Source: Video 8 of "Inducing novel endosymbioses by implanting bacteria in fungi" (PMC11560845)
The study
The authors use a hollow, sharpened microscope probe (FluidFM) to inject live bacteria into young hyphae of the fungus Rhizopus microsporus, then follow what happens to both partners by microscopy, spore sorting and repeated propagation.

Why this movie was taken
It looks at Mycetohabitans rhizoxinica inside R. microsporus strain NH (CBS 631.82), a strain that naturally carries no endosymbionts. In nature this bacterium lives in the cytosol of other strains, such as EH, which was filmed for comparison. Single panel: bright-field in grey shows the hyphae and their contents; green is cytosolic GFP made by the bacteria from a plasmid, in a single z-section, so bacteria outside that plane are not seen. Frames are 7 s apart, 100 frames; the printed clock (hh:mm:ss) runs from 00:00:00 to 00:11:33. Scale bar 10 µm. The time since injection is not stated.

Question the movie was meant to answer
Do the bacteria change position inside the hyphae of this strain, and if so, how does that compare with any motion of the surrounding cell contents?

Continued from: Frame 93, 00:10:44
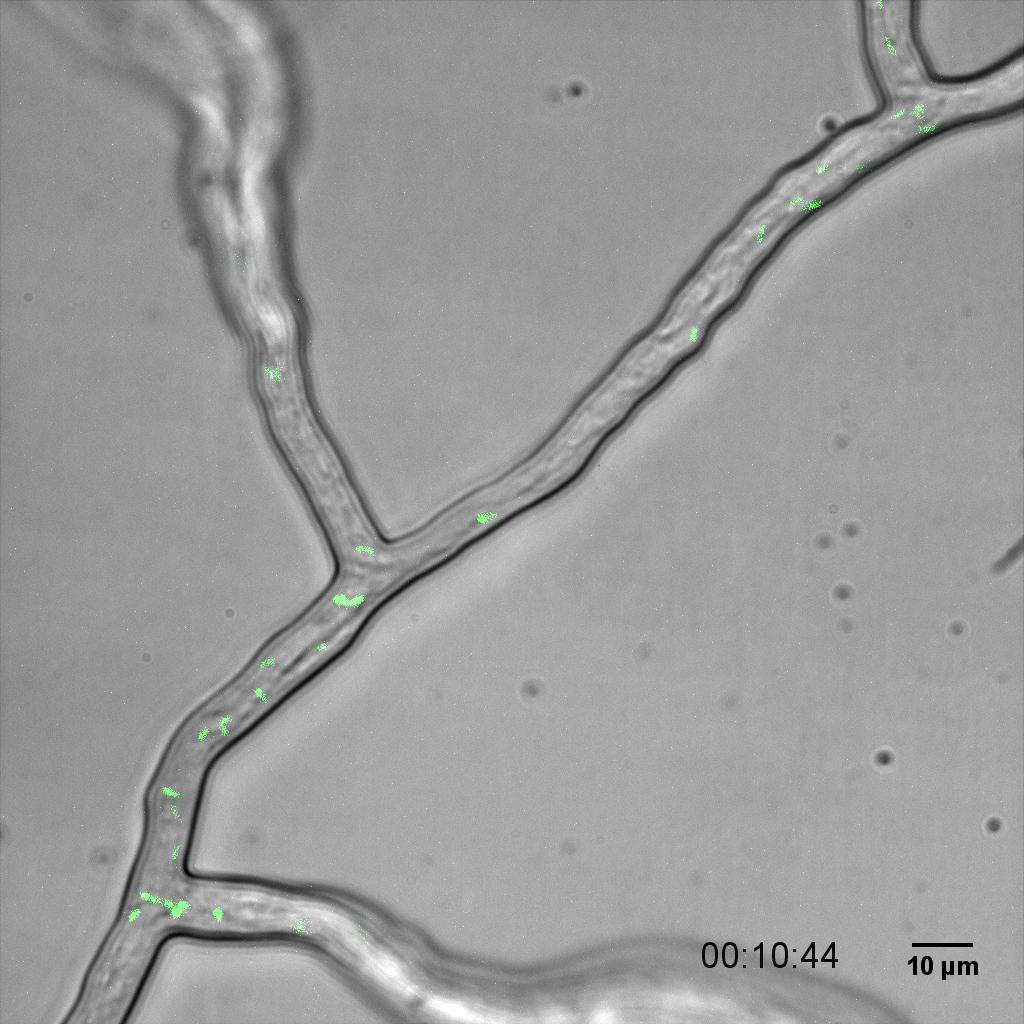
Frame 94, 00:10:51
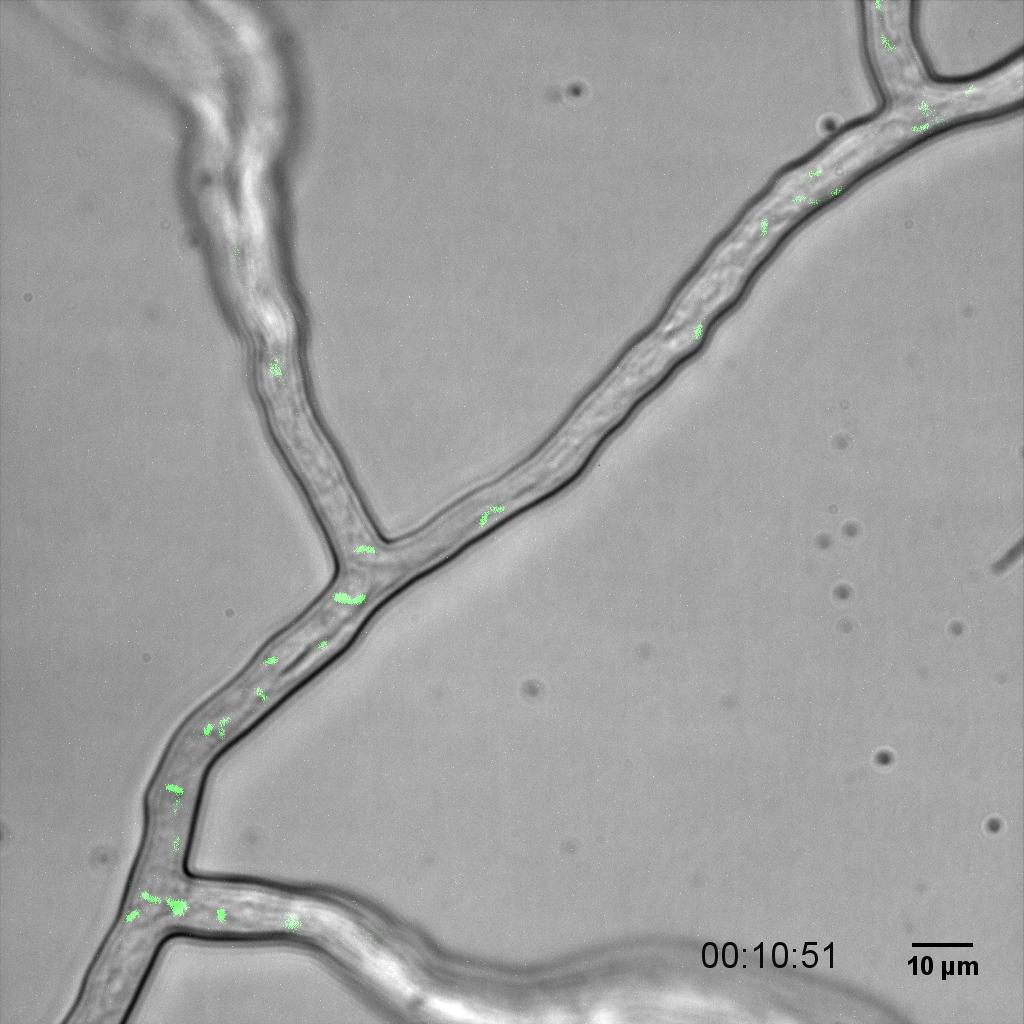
Most of the bacteria keep creeping forward with the slow cytoplasmic drift. Cells at the bend above the lower junction, near the midway pair and in the upper side branch mostly advance about 0.5–1 µm in 7 s, as 0.08 µm/s predicts, although some stay put.

Departures from that drift are local. Beyond the upper branch, the compact object left when one running cell caught up with another now shows as two rod-like parts at an angle. The same two bacteria beginning to slide apart explains this best; 7 s is too short for growth and division to produce it. In the distant group, one wall-side cell seems to run nearly 5 µm forward (about 0.7 µm/s), if its identity is right, while a near neighbour slips back about 1 µm. In the lower side branch, the deeper cell moves just over 1 µm outward as the next shifts slightly inward, too close together for one uniform flow. Motor-driven pulling or narrow counterflow still fits, with bacterial motility not excluded.

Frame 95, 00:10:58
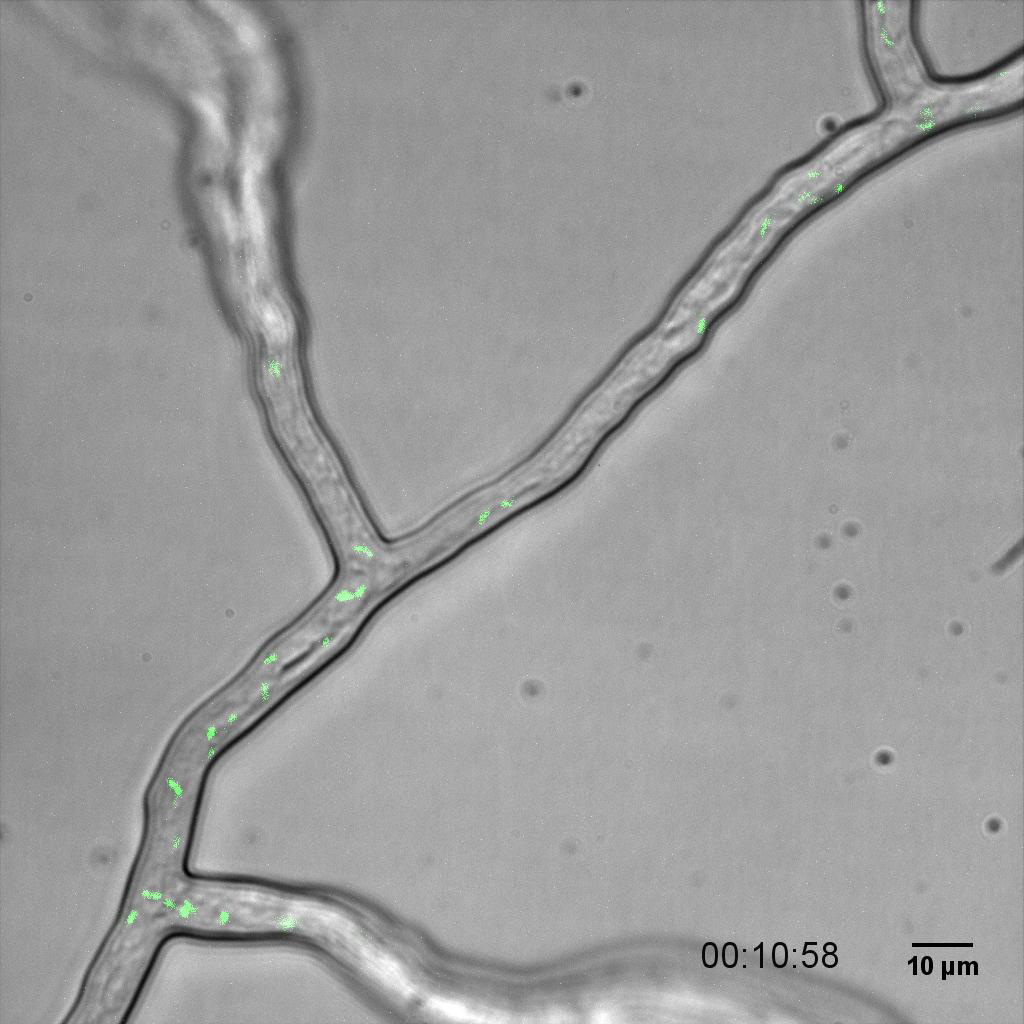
Bacteria in contact keep parting while the slow drift continues. Beyond the upper branch, the angled object is now two separate cells: the front one advances about 2 µm (near 0.3 µm/s) and the rear one holds, so their meeting did not bind them together. At the lower junction, the large bright group also comes apart. Its main part slips about 1.5 µm into the side branch, leaving a small cell behind, as the deepest visible cell there shifts slightly outward. Such selective, opposed moves again fit local pulls or narrow streams, with bacterial motility still possible.

At the bend, a faint cell appears by the inner wall; it either slipped back about 4 µm or entered the optical plane. A crosswise rod below it swings lengthwise with little travel, so local shear or a pull on one end probably acts. Several cells farther along creep 0.5–1 µm forward, as the drift predicts. The distant wall-side cell that seemed to run now moves under 1 µm, so any run was brief.

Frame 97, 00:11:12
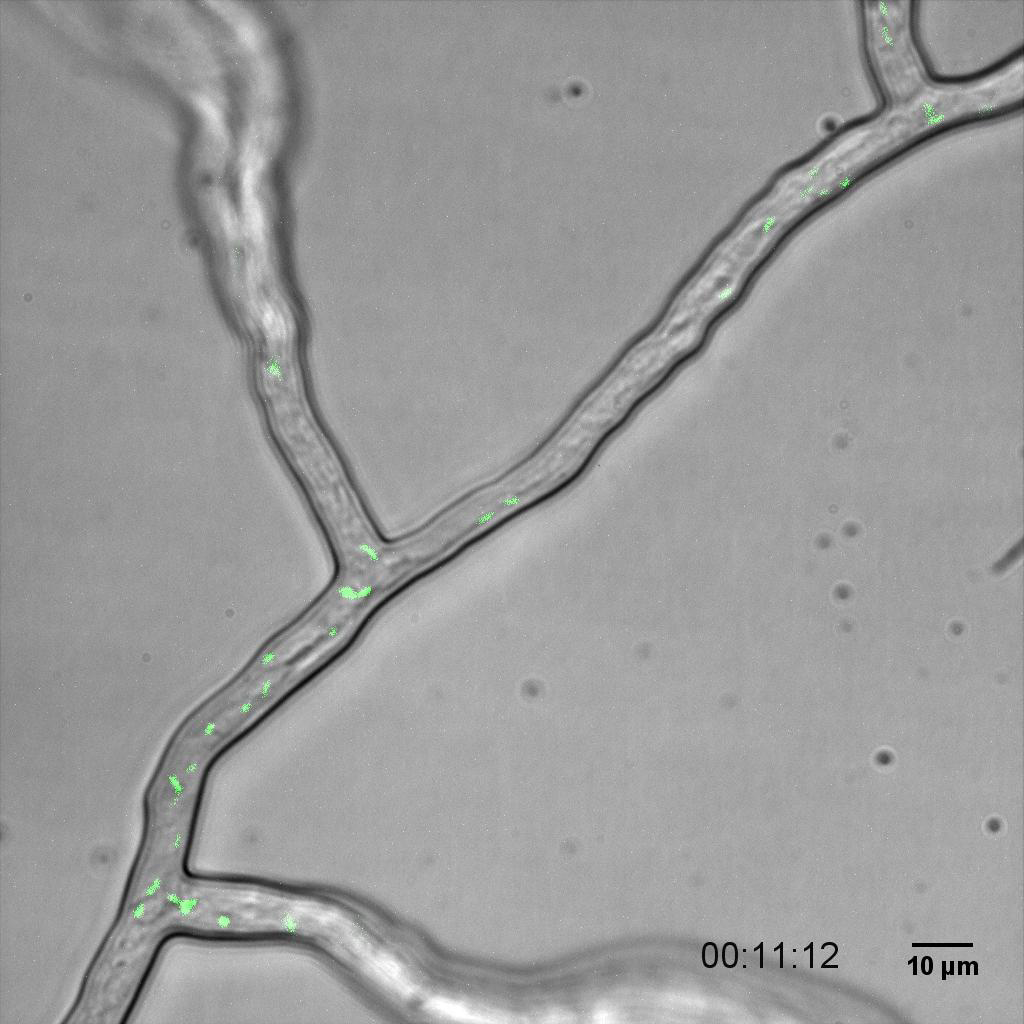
Slow drift and brief individual runs continue side by side, and a large host structure can now be seen moving with the drift. Midway along the hypha, an elongated inclusion, probably a vacuole or other organelle, shifts about 1 µm toward the upper branch in 14 s, and the small bacterium beside it moves about 2 µm the same way. This agrees with the steady forward creep of the finer granules, about 0.05–0.08 µm/s along most of the tube, though the inclusion's outline changes with focus. Across the tube a bacterium stays put, so the flow is uneven. The bent pair, now at the upper branch, and the distant cells mostly advance 0.5–1.5 µm, as carriage would give.

Far beyond that branch, a wall-side cell moves under 2 µm, then leaves the wall and covers about 5 µm in 7 s (0.7 µm/s), ten times faster than the granules. At the bend, the faint cell slips back about 4 µm, mostly in the first step, which favours true retreat over mere entry into the plane. At the lower junction, a crosswise rod turns progressively toward the main axis, probably through local shear or a one-ended pull. Bacterial motility remains possible.

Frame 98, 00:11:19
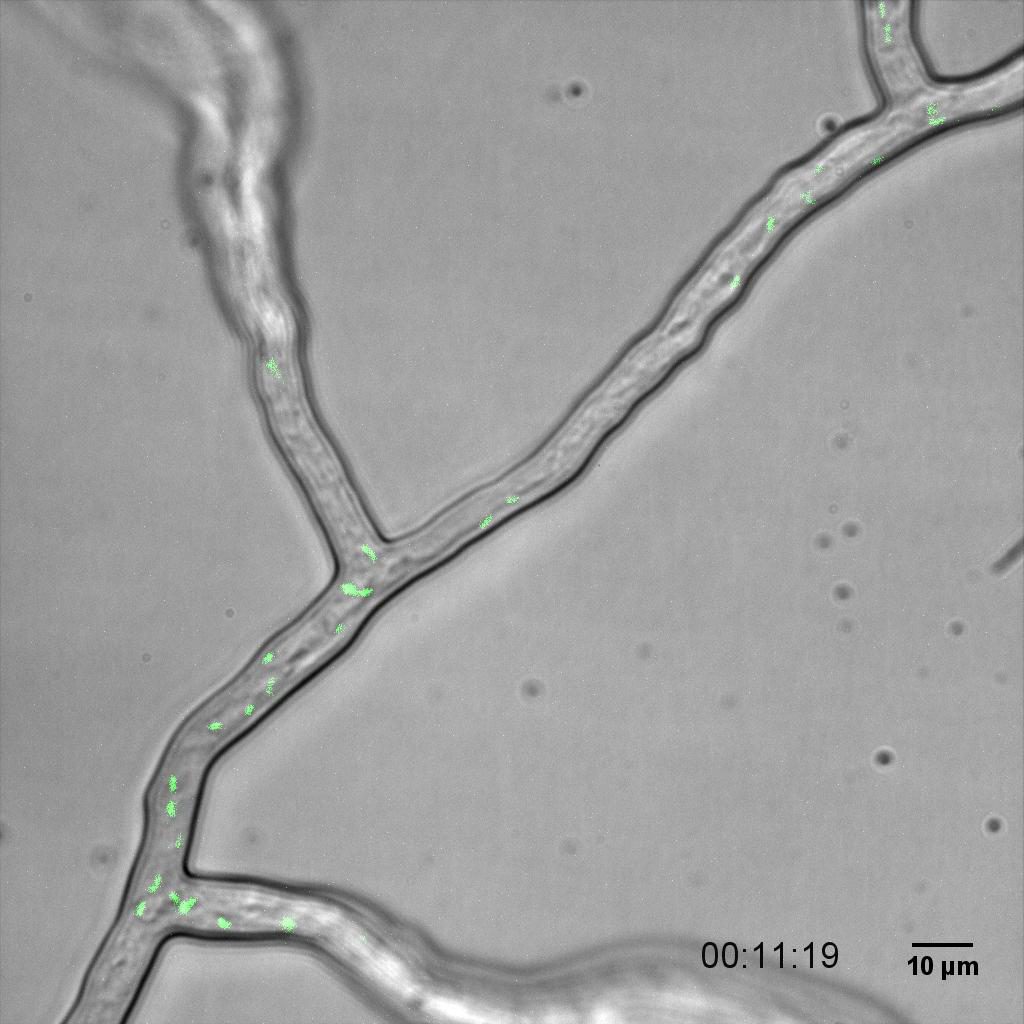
The symbionts still move in selective bursts over a slow drift. Far beyond the upper branch, one cell beside the wall seems to run nearly 7 µm forward (about 1 µm/s), if its identity is right, and another behind it advances nearly 3 µm. The cell between them barely moves. A fast stream filling the tube would have carried it too, so a narrow stream or motor-driven pull fits better, with bacterial motility still possible.

Midway along the main hypha, four small cells advance about 0.7–1 µm, as the drift predicts, while one near the opposite wall holds. The elongated inclusion draws in at its ends and its centre hardly shifts in this step, so it says little by itself about co-transport.

At the bend, two distinct cells now lie in line and the faint one by the inner wall is gone; local retreat or movement through the optical plane could explain this. Bacteria at the lower junction and in its side branch nearly hold, so transport there has paused.

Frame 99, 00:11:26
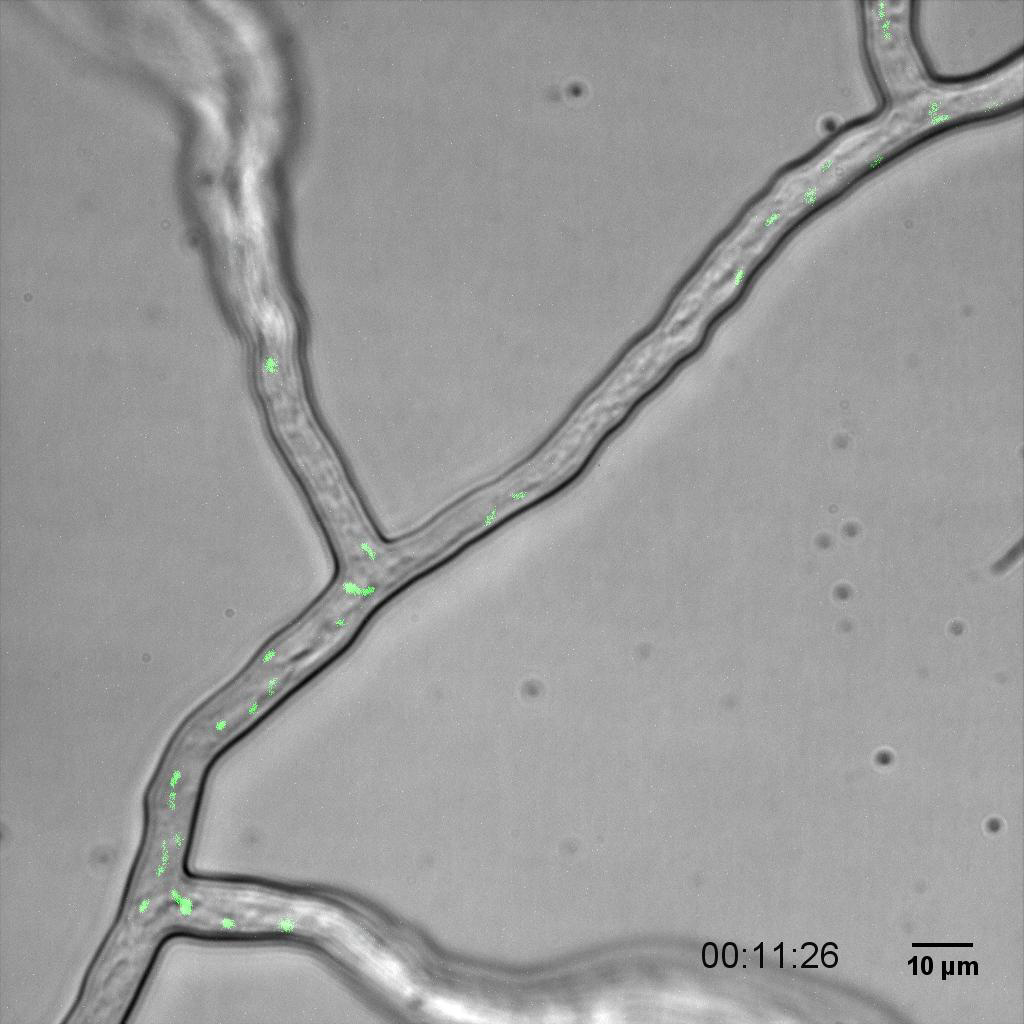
Transport at the lower junction restarts, so the pause I described there lasted only about one frame. The rod that had been turning toward the main axis now appears to run about 4 µm up the main hypha (roughly 0.6 µm/s), drawing level with the faint cell near the inner wall, which hardly moves. The rod's signal is stretched and dim, probably because it moved while being scanned, though a second cell entering the plane could also explain this. The cells at the mouth of the side branch stay within about 0.5 µm, so a narrow stream or motor-driven pull again fits better than a surge through the junction; bacterial motility is still possible.

At the bend, the rear cell advances about 1.5 µm and nearly closes on the one ahead. Many cells farther along, including the two just beyond the upper branch and most of the distant group, creep about 0.7–1.7 µm forward, near or somewhat above the drift estimate. The bent pair and some wall-side cells lag, so the drift remains uneven.

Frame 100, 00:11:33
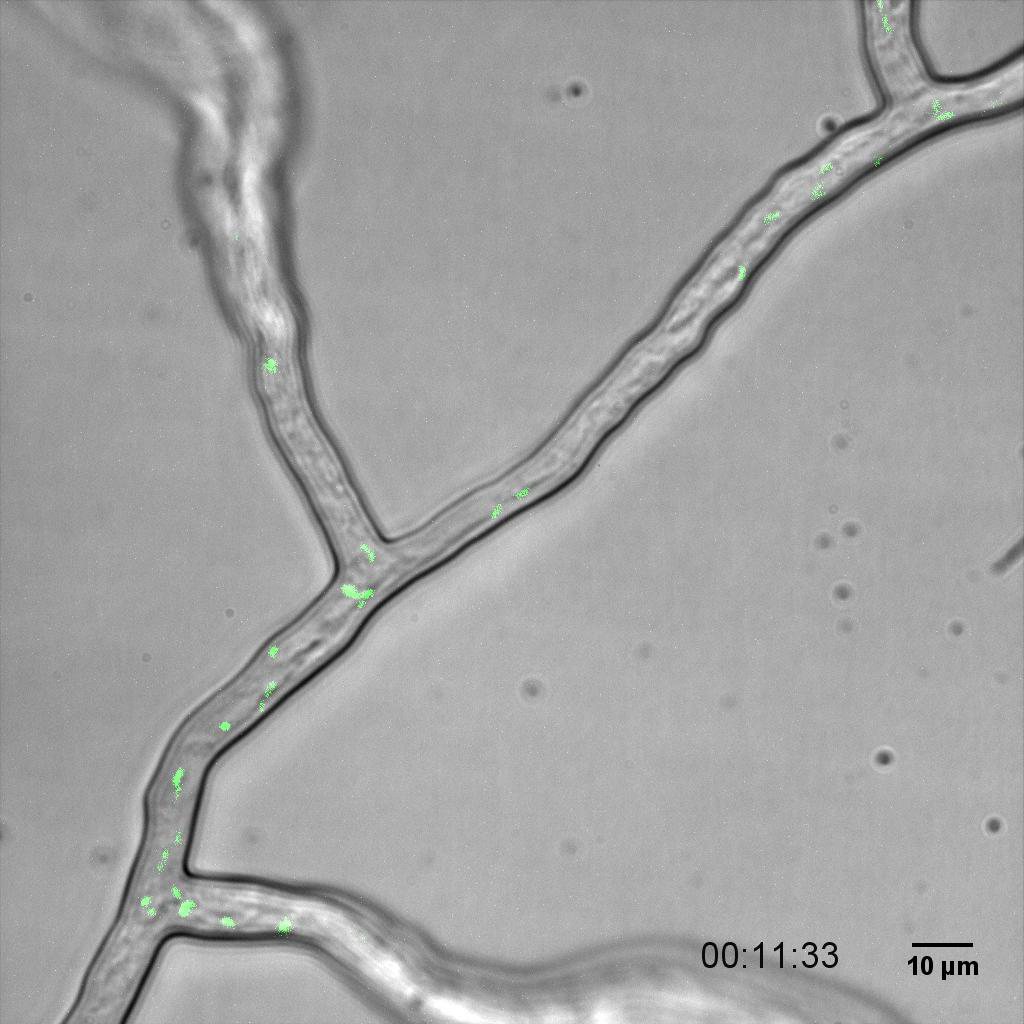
Brief individual runs continue over the slow drift to the movie's end. The small cell trailing the bent pair appears to advance 4–5 µm in 7 s (about 0.65 µm/s) and stops against the pair, which stays put. That selectivity again fits a local pull or narrow stream, with bacterial motility not excluded, and the contact does not show adhesion.

The rod at the lower junction, compact again, has stopped, supporting motion as the cause of its stretched signal. Beside it, one spot now shows as two cells; a second entering the plane is likelier than division within 7 s.

Elsewhere many cells creep 0.7–1.5 µm forward while near neighbours hold. The elongated inclusion appears to shift 1–2 µm the same way, as the bacterium across from it advances about 1 µm, so both are probably carried by the same slow flow.

Overall, bacteria do change position in NH by two means: slow, uneven carriage at about the speed of the granules around them, and short, reversible runs about ten times faster that the host contents do not share.

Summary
The hypha acts as one apparently continuous tube of cytoplasm that carries GFP-marked *M. rhizoxinica* as scattered single cells and small groups. Two kinds of movement overlap from 00:00:00 to 00:11:33. The first is slow, uneven carriage away from the lower junction. Granules and larger inclusions creep that way throughout, at about 0.02–0.04 µm/s below the upper branch and 0.04–0.07 µm/s beyond it, and bacteria between runs typically move at similar or slightly higher speeds (0.02–0.05 and 0.03–0.09 µm/s). This is probably bulk flow, perhaps drawn toward growing tips outside the field. The second is a set of brief runs by individual bacteria, roughly 0.3–1.2 µm/s, which stop and sometimes reverse while neighbours micrometres away hardly move. The runs go both ways but more often forward.

Holding is temporary. A wall-side cell long at rest beyond the upper branch runs about 18 µm by 00:09:13, and the bent midway pair, which first looked tethered, moves to the upper branch between 00:07:28 and 00:10:51, about 12 µm, much as drifting cytoplasm would carry it. I saw no clear division or spore entry.

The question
Yes, the bacteria change position in NH. Part of the motion is shared with the cell contents: slow bacteria beyond the upper branch keep pace with the granules beside them, best seen by comparing 00:07:28 with 00:10:51. The runs are not shared. They are about ten times faster than the contents and include backward runs against the drift, best seen at 00:01:24, 00:05:08–00:05:22 (opposite runs within seconds), 00:07:28–00:07:42 and 00:09:20–00:10:09 (about 32 µm).

The cause of the runs is not shown here. The movie of natural host EH looks similar in kind: bacteria run both with and against the moving contents, over tens of micrometres. In another EH movie of the study, bacteria almost stop during treatment with ciliobrevin D, a dynein inhibitor, and regain part of their motion later, while solvent controls keep moving. Motor-driven pulling is therefore the likeliest cause in NH too, but this was not tested in NH, and stopping could also reflect reduced flow. Type strains were found nonmotile in culture, although the species description had reported motility [PMC3022634], and the genome lacks the twitching motor PilT [PMC3102044], so self-propulsion is less likely. The single optical plane and 7 s interval leave some identities uncertain, and one hypha per strain cannot rank NH against EH.

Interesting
1. Runs are selective, reversible and biased forward. Bacteria may be pulled directly or hitchhike on host organelles. I am confident of the selectivity and of the speed difference from the contents, not of the cause. Apply a dynein inhibitor to NH, compare live bacteria with killed ones and inert beads, and depolymerise actin or microtubules in turn. Microtubule drugs may need care, because *Rhizopus* resists rhizoxin through an amino acid exchange in tubulin [PMC3128126].

2. The bright bent object appears to stay together for about five minutes while moving several micrometres (00:06:32–00:11:33), although two bacteria that met beyond the upper branch at about 00:09:41 parted again within 90 s. It could be unseparated sisters, one long cell, or a pair enclosed by host membrane. Confidence is low. Membrane dyes, a division marker and longer z-stacks would separate these.

3. Side branches exchange bacteria unevenly. Cells enter and back out of the lower branch (00:07:28, 00:10:44), while those in the upper branch move little after 00:04:12. Branch growth may set where symbionts go. Confidence is moderate for the pattern, low for the cause. Track bacteria and beads while measuring tip growth in each branch.

